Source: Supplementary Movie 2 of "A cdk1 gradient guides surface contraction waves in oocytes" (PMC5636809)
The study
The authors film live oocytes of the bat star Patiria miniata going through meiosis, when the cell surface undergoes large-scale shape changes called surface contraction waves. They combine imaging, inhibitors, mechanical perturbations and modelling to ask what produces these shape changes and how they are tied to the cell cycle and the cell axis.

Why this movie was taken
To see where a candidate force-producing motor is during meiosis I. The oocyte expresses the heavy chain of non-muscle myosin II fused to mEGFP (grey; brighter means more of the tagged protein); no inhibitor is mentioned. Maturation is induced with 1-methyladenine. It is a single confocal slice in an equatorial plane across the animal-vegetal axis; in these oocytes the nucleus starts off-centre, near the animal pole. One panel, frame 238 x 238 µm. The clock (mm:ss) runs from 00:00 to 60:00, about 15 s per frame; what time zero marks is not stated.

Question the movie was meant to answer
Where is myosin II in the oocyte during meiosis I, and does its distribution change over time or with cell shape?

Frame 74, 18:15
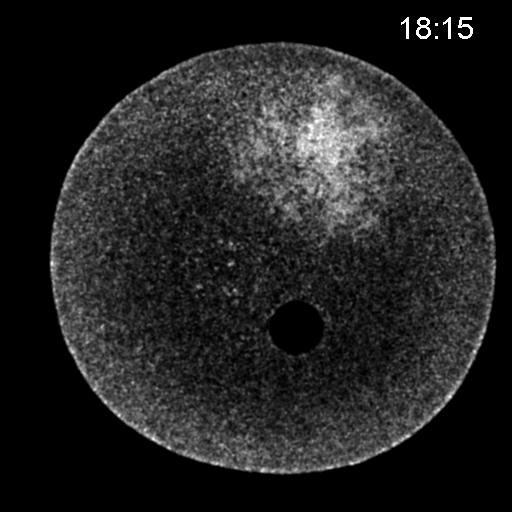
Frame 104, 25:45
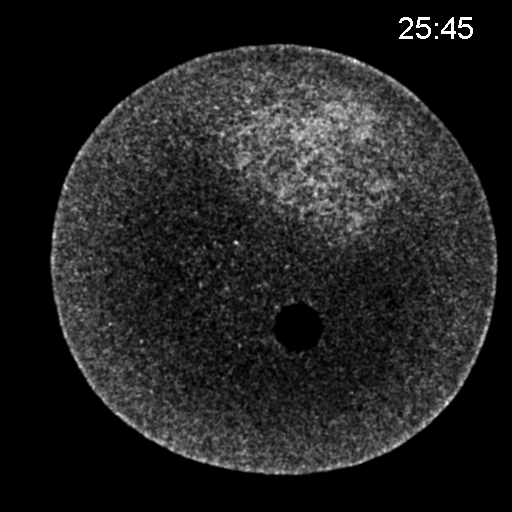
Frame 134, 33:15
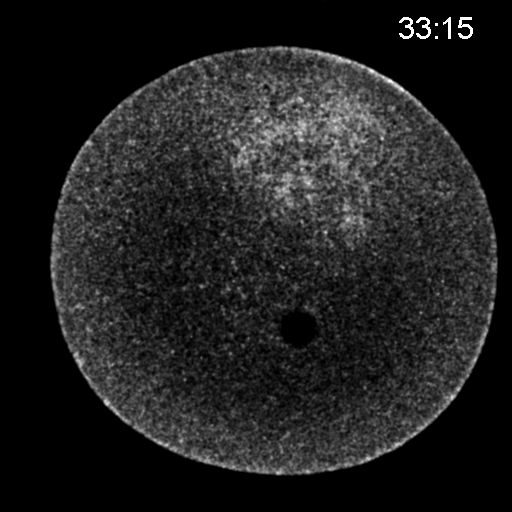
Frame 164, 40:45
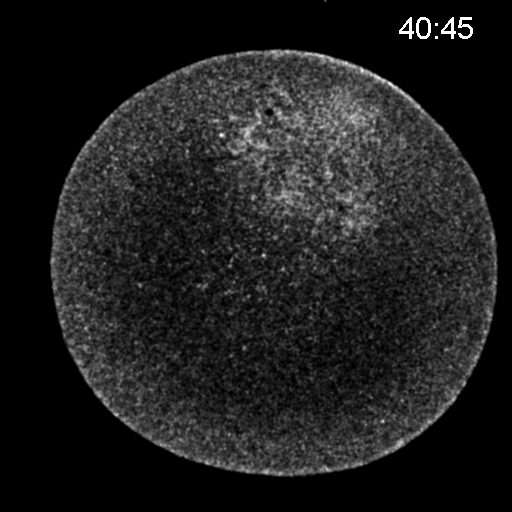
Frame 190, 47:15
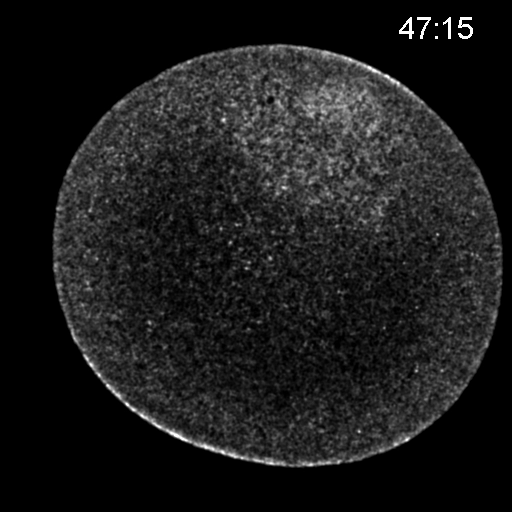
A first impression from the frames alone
An early animal myosin arc builds for half an hour, then disappears just before the wave reaches it. Seen: from about 18:00 an arc of cortical myosin II grows where the earlier loss was strongest. It is the strongest cortex at 33:15-44:30. It is much weaker at 51:15-51:45, while the vegetal cap and flanks are loaded, and it reloads strongly from 52:30. Established: high Cdk1-cyclin B restrains Ect2/Rho, so growth of this arc during that period is not what the simple wave model predicts. Inference: three causes of the pre-wave loss can be separated. The vegetal and flank cortex could compete for a limited motor pool. The animal cortex could be diluted by stretching as cytoplasm is pushed under it. A local spindle-linked recruiter could switch off at anaphase. Loss and reloading at one site within about two minutes suggest two recruitment routes on the same cortex.

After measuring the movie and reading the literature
Myosin patch at animal pole fades before wave
In the one starfish egg cell filmed with this marker, myosin slowly gathers for about 25 minutes on a small patch of surface at the animal pole, about half of that excess leaves within roughly four minutes, and strong myosin arrives with the contraction wave; surface elsewhere ahead of the wave tends to show a shallower dip, and the cause is untested.

First, what could not be tested. Only one oocyte in this paper's movies carries tagged myosin, with no membrane dye, z-stack or spindle label. The existence of the animal patch therefore stands at 1 of 1 cell, and its cause is untested.

What is seen: after cortical myosin is shed at meiotic entry, most deeply at the animal cap, it returns there alone. Excess over underlying cytoplasm goes from about 135 display units at 8-18 min to 343 at 34 min and 370-385 at 42-47 min, while shoulders stay nearly flat and the rest declines. The patch spans about 36-45 degrees. Bleaching cannot raise one sector while others fall, and edge sharpness is steady.

The fade is real but partial: 369 at 47:00 to 181 at 51:00, never back to the earlier floor. It is not private to the cap. In a fixed window before local wave arrival, 12 other late-reached sectors have peak at 0.80 of baseline against 0.95 in a metaphase null; the arc is at 0.70. On the excess measure the others (0.70+-0.15) overlap the null (0.96+-0.15), so their dip is a shift of the mean, while the arc (0.47) is clear. Early vegetal sectors show little dip. Minima are ordered with wave arrival, though that statistic is partly built in.

Causes stay open. Cytoplasm is not depleted locally before arrival (0.96x; 1.24x under the arc), which weakens pool competition. Speckles flanking the pole drift outward, perhaps 10% in length, enough for part of the dip; but automatic strain estimates were inconsistent and failed their null. A spindle-linked switch-off cannot be judged.

One result goes against the two-route idea. In the RhoA-GTP movie, a different oocyte, edge-aligned excess in two animal sectors rises from about 28 to 58 and drops to 22 before the wave. It is marginal, about 7% of the wave signal, and invisible by eye. It could mean weak RhoA under the patch, or denser membrane or cortex seen by both probes. I therefore do not claim recruitment without RhoA.

The text passages I read describe neither event, but Fig. 2b's cortical myosin kymograph displays the last minutes: pale animal stripe, dark gap, red wave. Satoh and colleagues reported an animal-pole tension drop before the polar-body bulge, then a rise. What remains new is modest: the slow build-up, and numbers for build-up and loss, in one cell. A membrane marker, z-stacks and more myosin oocytes would decide it.

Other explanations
Stretch dilution. FOR: the pole bulges at that time; speckles at about +-190 px drift outward to about +-210 px (by eye), roughly 10% in length or up to 20% in area. AGAINST/UNRESOLVED: speckle tracking gave inconsistent arc strain (0.875-1.15, correlation about 0.5) and failed its metaphase null (0.94-1.10). Contributor 60%, sole cause 12%.

Limited-pool competition. FOR: paper reports about 20% subcortical depletion, and the authors' reply says NMYII is probably limiting. AGAINST: just before arrival cytoplasm is 0.96x beside other late-reached cortex and 1.24x under the arc. Sole cause 10%.

Spindle-linked recruiter off at anaphase. FOR: larger fractional loss at the arc. AGAINST: loss timing fits the wave-ordered dip; no spindle label here. Contributor 40%.

Weak local RhoA behind the patch. FOR: faint rise and dip in Movie 3. AGAINST: marginal, invisible by eye, other oocyte. 35%.

Membrane or cortex thickening shared by both probes. FOR: same faint trend with a second probe. AGAINST: the myosin patch is much stronger than the RhoA-probe one. 25%.

Rising cytoplasm masking the patch: raw peak also falls 177 to 125, so not sole cause. Plane shift: about 10%.

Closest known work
Nearest overall: PMC5636809 (opened), Fig. 2b plots the end of the patch, its loss and reload. Left as new: the about 25-min build-up, its size, and numbers for the loss, in the same single oocyte.

Nearest independent: PMC3832532 (opened, passages), Satoh 2013, starfish. Animal-pole tension is below vegetal tension from 6 min before to 1 min after the polar-body bulge, then rises; it cites earlier work that actin decreases at the top of the animal pole before the bulge. Same order of events; tension and actin rather than live myosin, no metaphase build-up.

PMC6264906 (opened, passages): starfish wave drives flow; surface flow toward the band predicted, not imaged. No animal myosin patch in passages read.
PMC7705106 (opened, passages): sea star Rho wave, Rac, Arp2/3; no such patch in passages read.
PMC3179692 (opened, passages): mouse chromosomes induce an actin cap with myosin II ring; spindle-side enrichment, different animal and stage.
PMC12542822 (opened, passages): starfish Mos-MAPK targets include Rho regulators and MRCK; no patch in passages read.
PMC7401816 (abstract only): C. elegans dynein removes polar myosin.

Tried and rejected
First excess measure went negative because edge roll-off was included; replaced by edge-aligned profiles. Speckle strain, two methods: inconsistent, second failed a metaphase null; not used. My earlier statement that RhoA shows no matching rise was withdrawn after edge-aligned measurement of Movie 3. Bleaching, repeated frames, gross defocus: no support. Movie 4: animal pole dark. Searches for a published starfish metaphase myosin patch found none in open papers; the 2007 actin study is known only through citation.

